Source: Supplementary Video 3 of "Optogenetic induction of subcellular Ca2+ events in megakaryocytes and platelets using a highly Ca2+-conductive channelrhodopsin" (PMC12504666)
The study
The authors put a light-gated, calcium-conducting channel, ChR2 XXM2.0, into mouse bone marrow-derived megakaryocytes and use blue light on part or all of a cell to test what calcium entry does.

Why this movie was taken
To follow the internal demarcation membrane system (DMS) after light on a peripheral region of the cell. Virally transduced megakaryocytes sit on a fibrinogen-coated surface. Left: bright field. Right: ChR2 XXM2.0-mKate2 (red), marking DMS and plasma membrane; imaging red does not open the channel. A blue rectangle marks the area lit at 488 nm for 3 min; observation then lasts 20 min, one image per 30 s. The clock gives time after illumination. Scale bar 22 µm. The supplement lists two clips, without and then with 100 µg/ml soluble fibrinogen, which competes with the coating for integrin αIIbβ3. The title card seen is for the soluble-fibrinogen condition; whether this file holds both clips is unsure.

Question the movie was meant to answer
Does the distribution of the red-labelled membrane, or the cell's shape or position, change after local illumination, and if so how?

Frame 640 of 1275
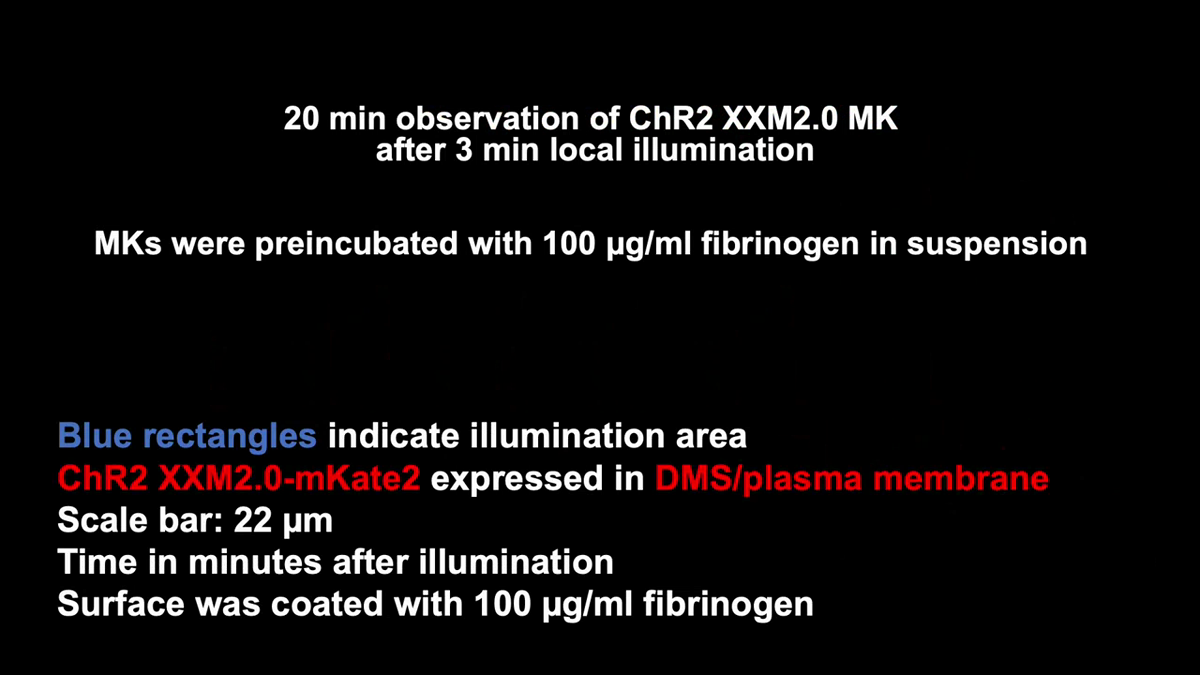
Megakaryocytes are the giant marrow cells that make platelets, and they store the membrane for them in the DMS, an internal network continuous with the plasma membrane. Here both carry ChR2 XXM2.0-mKate2, so one protein admits calcium under blue light and also reports where the membrane lies. In platelets and megakaryocytes, a calcium rise is known to activate Rap1 through CalDAG-GEFI, which lets talin switch integrin αIIbβ3 to its high-affinity state (PMC9604507, for platelets); calcium also drives myosin through calmodulin and myosin light-chain kinase. Ligand-bound αIIbβ3 then couples the fibrinogen coat to actin, so calcium entry at one edge could bias adhesion, contraction and DMS position toward or away from that edge.

This clip tests the integrin's share. The title card says the cells met 100 µg/ml fibrinogen in suspension, on top of a coated surface. Soluble ligand should occupy αIIbβ3 and weaken its grip on the coat, although resting integrin binds soluble fibrinogen poorly, so the competition probably bites hardest once calcium has activated the receptor. If DMS movement depends on that anchorage, it should be blunted or altered.

The clip that ends just before this card, without soluble fibrinogen, gives the comparison: over 20 min the labelled DMS travelled about 24 µm, some 14 µm of it toward the lit side, as the cell body moved and drew out a long tail, while a labelled, unlit neighbour moved less than about 1 µm. No cell of the soluble-fibrinogen condition is visible yet, so its starting shape, DMS distribution and any response remain unknown.

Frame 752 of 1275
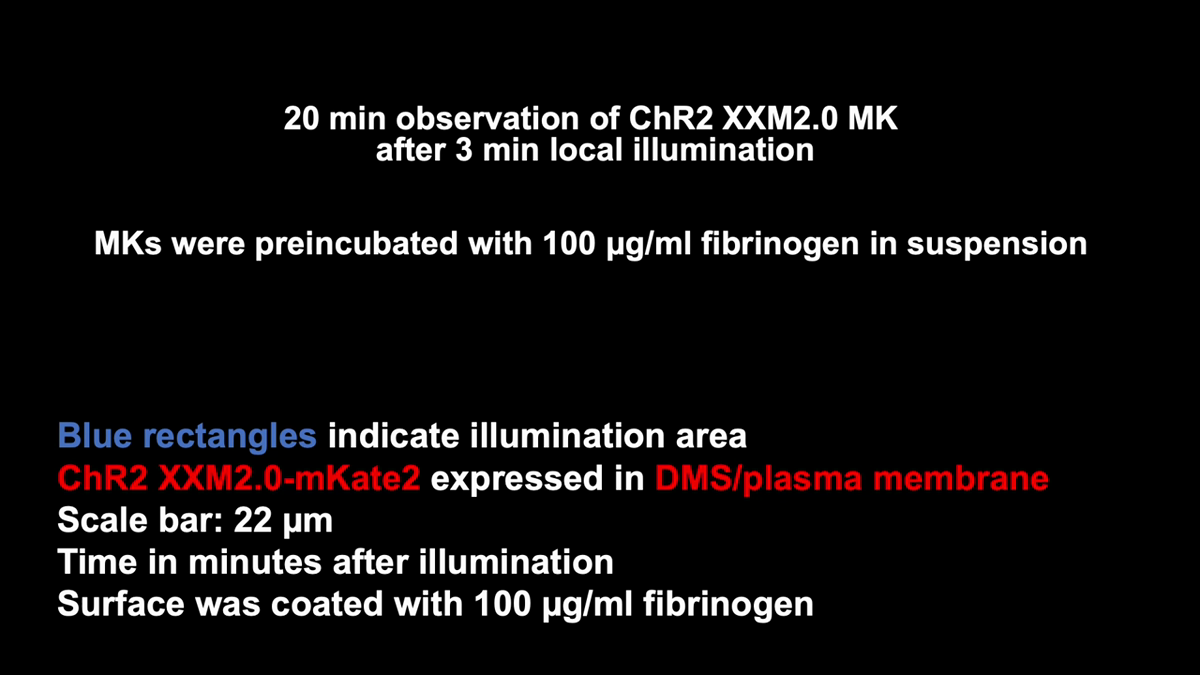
The megakaryocytes have still not appeared: the title card for the soluble-fibrinogen condition simply holds, so no biological time has passed, and this says nothing for or against an integrin role in DMS movement.

When the cells appear, the useful distinction will be between DMS shifting inside a cell whose outline stays put, which would point to internal cytoskeletal forces, and the whole cell moving or retracting and carrying its DMS along, which would point to altered adhesion or contraction at the edge. The bright-field outline read against the mKate2 signal should separate the two. Because the clock starts after the 3 min of light, the first image may already include an early response to calcium entry, so it should not be taken as an unstimulated baseline.

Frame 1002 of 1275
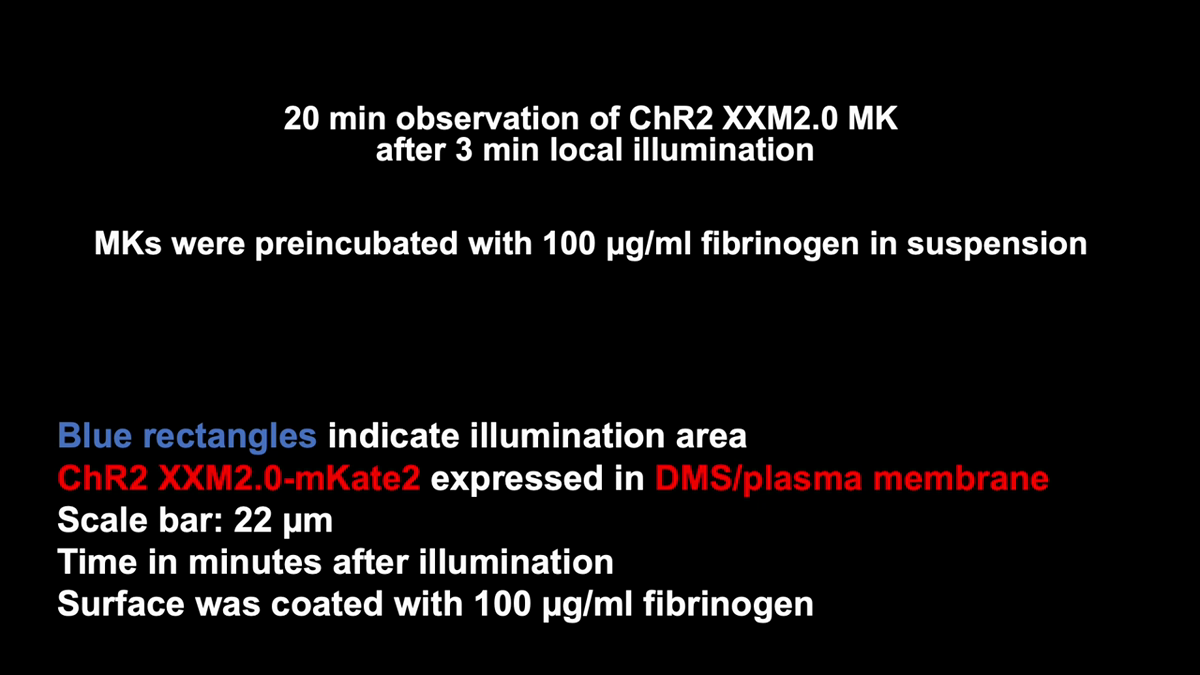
The megakaryocytes are still not in view: the same soluble-fibrinogen title card holds, so these frames show nothing about the DMS, the cell outline or the effect of local calcium entry.

One earlier point needs a condition. I suggested that competition would bite hardest once calcium had activated αIIbβ3, but the card says only that the cells were preincubated with fibrinogen in suspension. That stronger effect requires free fibrinogen to remain in the medium during and after the light. If it was diluted or washed away, the block would depend on ligand already bound beforehand, and integrins newly activated by calcium could still grip the coat. A DMS response in this clip would therefore not by itself rule out αIIbβ3, and a missing response would need the clip without soluble fibrinogen for comparison.

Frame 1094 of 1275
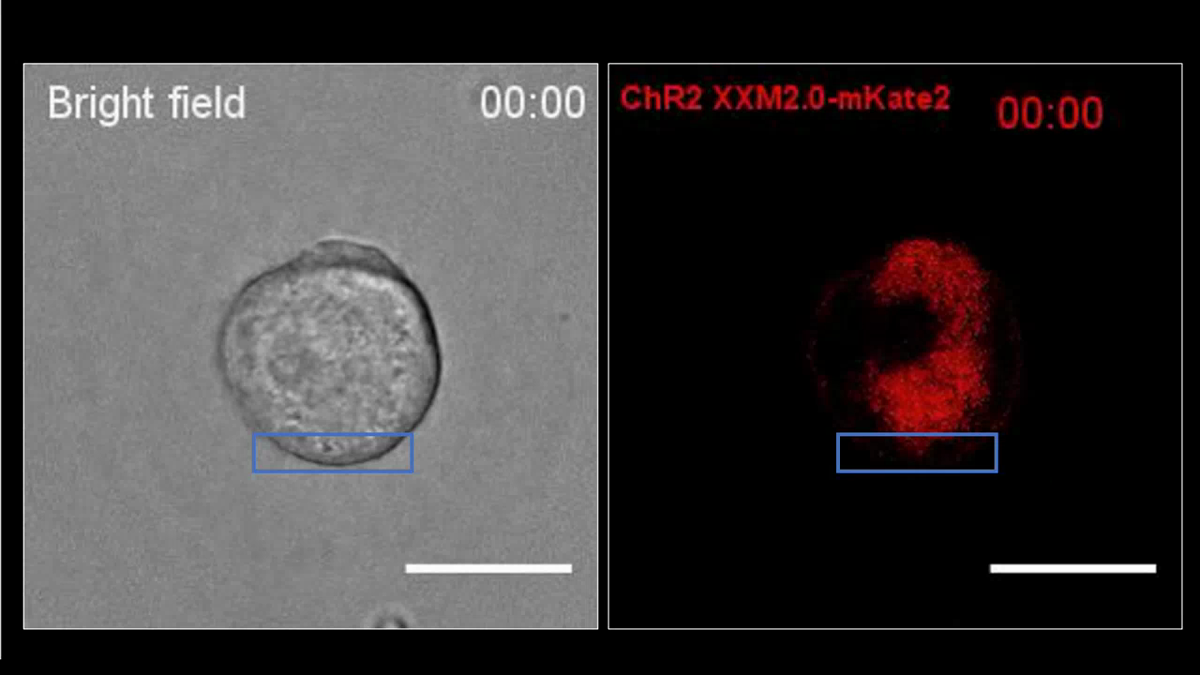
The megakaryocyte begins the observation rounded, about 29 µm across, with its DMS already asymmetric. The mKate2-labelled membrane forms a thick crescent around an unlabelled region on one side, probably the large lobed nucleus, which excludes the DMS. The plasma membrane is only faintly labelled, as expected if most of the channel sits in the densely folded DMS.

The illuminated strip covers a cell edge that contains little DMS; one lobe just reaches its inner border. Calcium probably entered there mainly through the surface membrane, with some possible contribution from that DMS tip, whose lumen is open to the outside. The opposite edge bears a smooth cap, and the crescent's other lobe extends into it, so it may be a membrane-filled bulge or a small spread region.

Because this is 00:00, after the light, neither the cap nor the crescent can be called a response. The rounded outline fits weak spreading on fibrinogen, but does not prove integrin block.

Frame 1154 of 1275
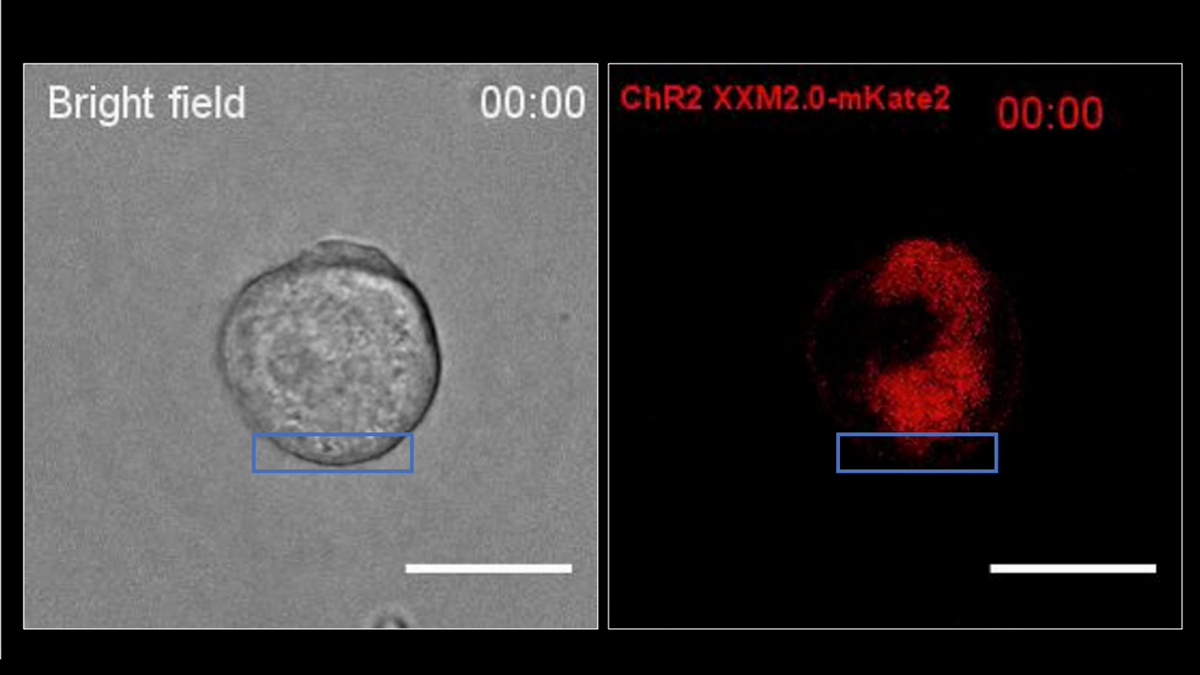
The megakaryocyte shows no change because no biological time has passed: the clock stays at 00:00 and the same first image is held, so the constant outline and DMS crescent are not evidence that the cell resisted the calcium signal.

The held image does give the starting geometry for judging a response. The labelled membrane is split almost evenly between the half of the cell body facing the light and the half facing away. The nearer DMS lobe ends just inside the illuminated strip, leaving a thin, almost DMS-free cortex between it and the cell edge. If calcium entry there drives internal transport, that cortical gap should fill or widen while the bright-field outline stays put. If it alters adhesion or contraction instead, the edge should advance or retract along with the DMS. Rolling is a third possibility for a rounded, perhaps loosely held cell: it would turn the crescent, the unlabelled region and usually the opposite cap together, mimicking DMS redistribution without any internal transport. A turn about the axis running from the cap to the lit edge would leave the cap in place, so a steady cap alone could not rule rolling out.

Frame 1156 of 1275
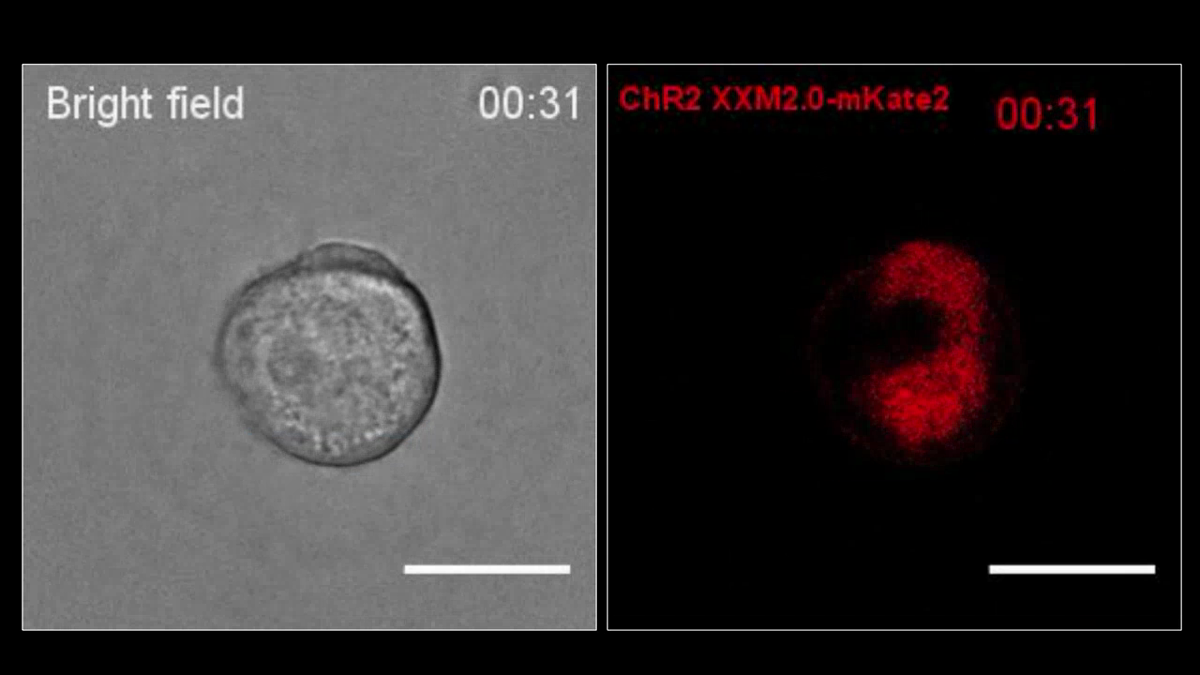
The megakaryocyte has now had its first half-minute of observation (the clock reads 00:31), and neither its shape nor its DMS has clearly moved. The outline beside the formerly lit strip stays put, the nearer DMS lobe still stops just short of that edge, and the crescent keeps its orientation around the unlabelled region and opposite cap. That shows no retraction, no rolling and no filling of the DMS-poor cortex over this interval.

The mKate2 signal looks slightly more concentrated in the lobe nearer the lit edge, but one pair of noisy images cannot separate membrane gathering from a small focus or intensity change.

The stillness does not mean that calcium failed to enter, since calcium is not imaged here. Hauling a bulky, folded membrane network by actomyosin probably takes minutes, so 30 s may be too short, and any fast response may have happened during the 3 min of light.

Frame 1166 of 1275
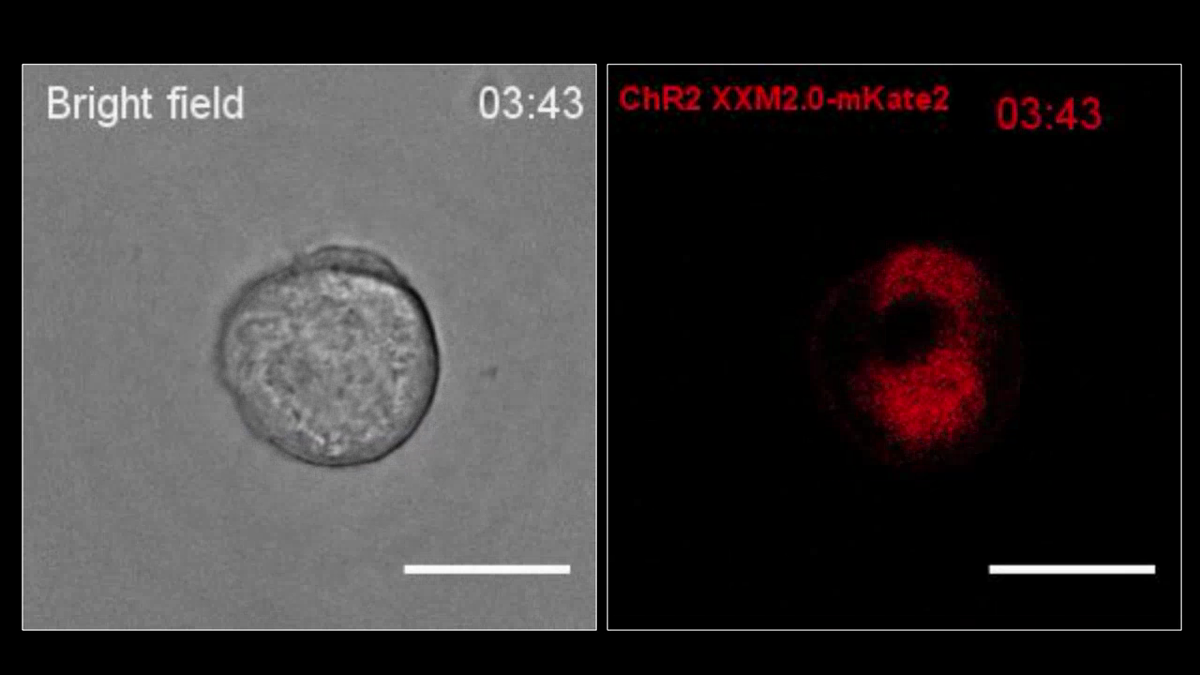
The megakaryocyte is now rearranging its interior while its outline stays nearly fixed. Over about three minutes the DMS gradually reshapes around the unlabelled region. The inner tip of the far lobe curls further round it and the band joining the two lobes thins and loses about a third of its mKate2 signal. The region becomes rounder, about 7 µm across, but stays open on its original side, where the signal remains far weaker than in the band. The half of the cell away from the light also begins to lose labelled membrane, about 14% against 5% in the lit half, more than even bleaching would explain.

The hollow probably marks a nuclear lobe shifting against the pliable DMS, or actomyosin drawing the membrane into two pools; a small focal drift could also expose a different section of it. Without a nuclear stain these cannot be separated. The cap holds its place, which argues against a roll that would carry it away, but not against a slow turn about the axis running from cap to lit edge.

Any bias toward the light is still slight: the near lobe broadens a little, but its tip has not advanced into the cortex of the lit edge or withdrawn from it. That edge also shows no clear spreading or retraction, so neither adhesion nor contraction has visibly remodelled it so far.

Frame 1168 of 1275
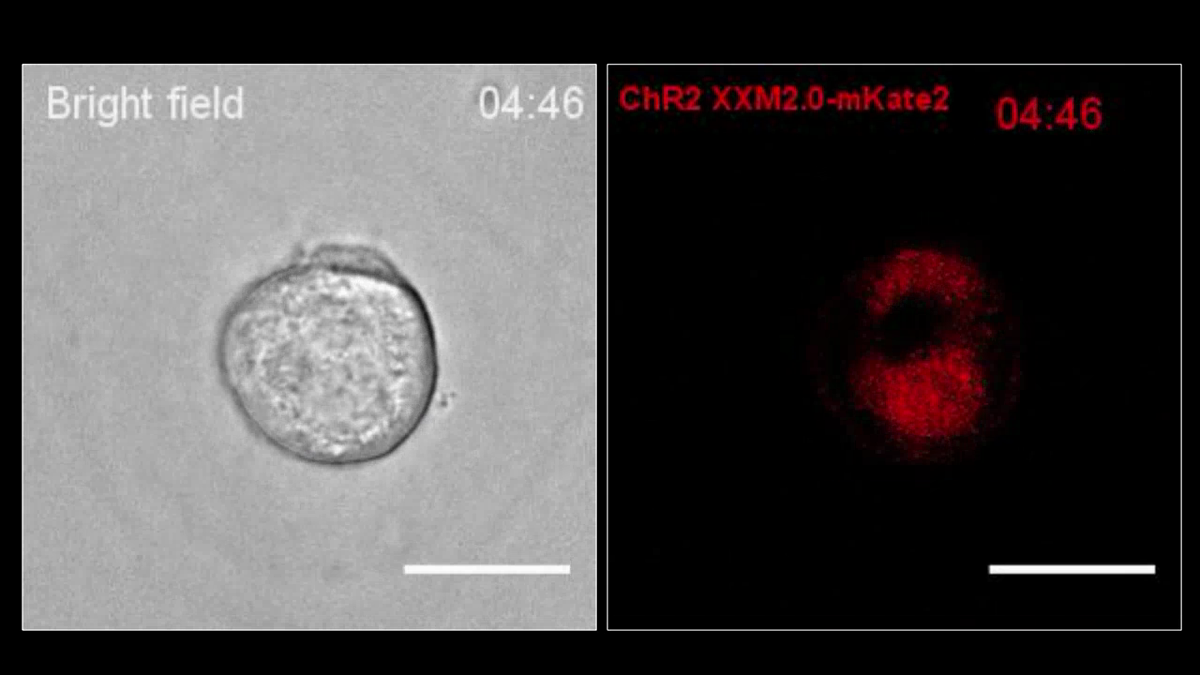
The megakaryocyte is now losing labelled membrane mainly from the far pool. Over the past minute the half facing away from the light loses nearly a fifth of its mKate2 signal, while the half facing it loses only 2–3%, too uneven for simple bleaching. The bridge along the flank drops to little more than half its strength and turns patchy, while the pool nearer the formerly lit edge stays dense and compact.

The unlabelled hollow is no longer the neat round shape of the last note. It is now a slanted gap, still darkest on its originally open side, but that side is gaining a little membrane as the bridge side empties. The hollow is therefore beginning to shift toward the old bridge rather than simply closing or reopening. That fits a nuclear lobe moving or turning against soft membrane better than progressive closure by a contracting ring, but the bright-field image also changes in brightness and contrast here, so a refocus may account for part of the drop.

The cell surface changes little: a slight step on one flank smooths out, and the cap holds its place. The near pool has not clearly moved into the lit-side cortex or drawn back from it, and that edge neither spreads nor clearly retracts. The membrane balance is tipping toward the lit half only because the far half is emptying, and the lit cell by itself cannot show whether calcium caused this.

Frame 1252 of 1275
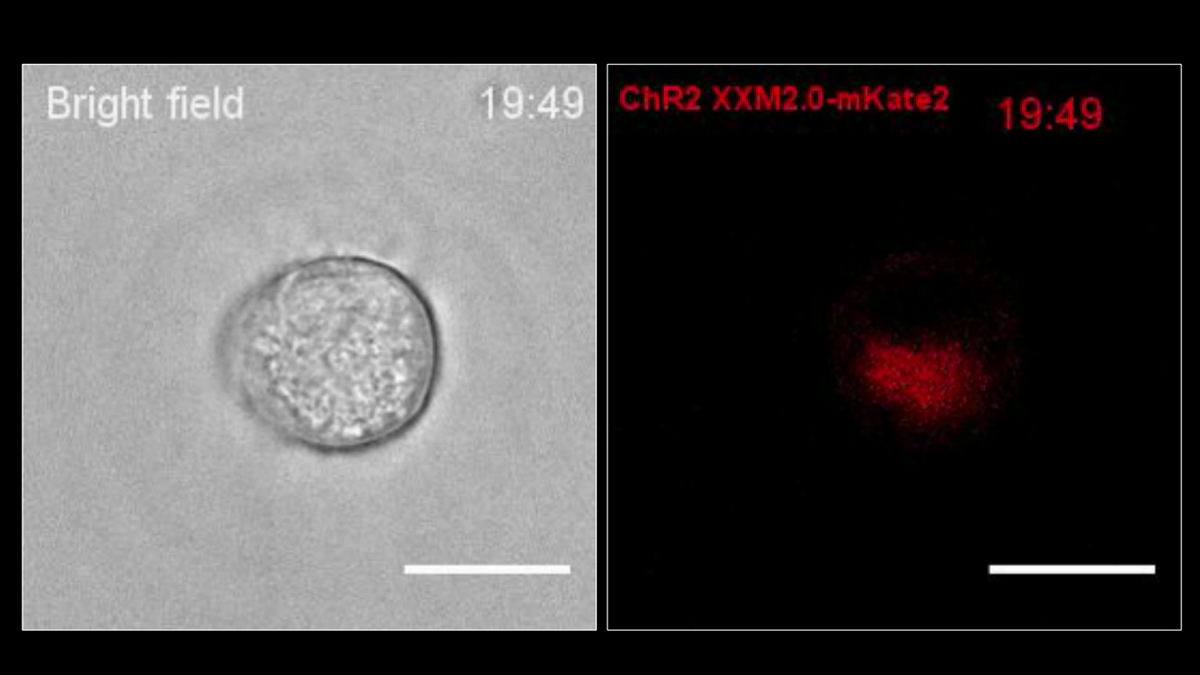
The megakaryocyte has become strongly polarised: about 80% of its labelled DMS now lies in the half facing the formerly lit edge, up from 58% at 04:46. The far pool first changes its connection. The old bridge fades while a thin strand strengthens on the opposite flank, outweighing it after about 05:50, so the hollow now opens toward the former bridge. The far pool is a rim around an enlarged, DMS-free hollow by 10:05, is almost gone apart from that strand at 14:20, and leaves only faint surface membrane by 19:28. A curved contour appears in bright field around the hollow, supporting a nuclear lobe that has moved across the cell or turned into view.

The far pool loses over 90% of its brightness and the near pool only about a quarter, so even bleaching cannot explain the asymmetry. Actomyosin may pull membrane toward the near side, or the nucleus may push it there. However, the near pool gains no signal and shrinks in section, so the imaged plane shows selective loss rather than proven transfer; DMS may have turned or moved out of focus, and the blurring of one flank fits that.

The opposite cap fades from focus over the same period, leaving a rounder outline. The lit edge draws in by nearly 2 µm, but the opposite edge of the body advances by just over 1 µm, so this is mostly a small shift of the whole body, or stage drift, with little true contraction. The DMS has not invaded the lit-side cortex. The lit-side bias therefore grows mostly over the first 10 min and persists despite soluble fibrinogen, with almost no migration; whether calcium caused it needs an unlit cell in the same condition.

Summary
Megakaryocytes store future platelet membrane in the DMS, which is continuous with the cell surface. Here ChR2 XXM2.0-mKate2 marks that membrane and should admit calcium where lit; calcium itself is not imaged. Elsewhere, calcium activates myosin and αIIbβ3, coupling actin to fibrinogen.

Without soluble fibrinogen (first clip), the cell moves: its labelled DMS travels about 24 µm in 20 min, some 14 µm of it toward the lit side, and the body draws out a long tail. A labelled, unlit neighbour moves about 1 µm or less and keeps its brightness.

With soluble fibrinogen, the rounded cell begins with a two-lobed DMS crescent and a cap opposite the lit edge (00:00). Neither changes clearly by 00:31. By 03:43 the bridge between lobes thins around a rounder unlabelled hollow, probably a nuclear lobe, and the far pool starts to dim. After about 05:50 the remaining connection lies on the opposite flank. The far pool is a rim by 10:05 and nearly gone by 14:20. By 19:49 one compact pool remains in the half facing the lit edge and the cap has gone from view. Cap included, the cell shortens from about 30 to 26 µm; the body alone shortens only from about 27 to 25.6 µm.

Slow actomyosin remodelling could explain this, as could a loosely held cell turning out of the imaging plane.

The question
Yes, the labelled membrane and the cell both change, and soluble fibrinogen separates the two. Without it the whole cell moves and carries its DMS (00:00, frame 460; 19:49, frame 574). With it the body shifts by less than 2 µm, yet labelled DMS in the lit half rises from about 50% to 80% of the total, and its centre comes about 5 µm closer to the lit edge (00:00, frame 1094; 03:43, frame 1165; 10:05, frame 1183; 19:49, frame 1252). This agrees with the authors' reading that the DMS polarises toward the light even when migration is blocked, and suggests that αIIbβ3 grip on the coat is needed more for migration than for DMS polarity. The polarity here comes from losing the far pool (over 80% of far-half signal); the near half also loses about 30%, and its tip draws back about 3 µm. One cell per condition, with different starting shapes and no unlit cell in the soluble-fibrinogen clip, cannot tie the DMS shift to calcium. In the companion bright-field movie a lit, spread cell contracts and moves, while one loaded with the calcium chelator BAPTA largely keeps its size and place, which supports calcium for the shape change only.

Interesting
The cap and far DMS pool disappear together. The cap may be a membrane-filled protrusion that is resorbed, or the cell may roll, carrying both out of plane; one flank also blurs by 19:49. I cannot choose between them. Z-stacks with surface-bound beads would separate rolling from transport.

The hollow changes sides before the far pool is lost: it opens first on one flank, then on the other, and a curved bright-field contour later surrounds it. The nucleus may be displacing soft DMS, myosin may be moving both, or the cell may turn about the axis from cap to lit edge, which would swap the flanks while leaving the cap in place. I am moderately sure the hollow is nuclear, but unsure about cause. A far-red DNA dye with blebbistatin could test this.

The DMS-poor cortex beside the lit edge persists and widens by about 1 µm. Cortical actin may exclude DMS there, perhaps strengthened by calcium. Confidence is low, because focus also changes. Far-red actin imaging, comparing lit and unlit edges and moving the lit site around the cell, would test it.

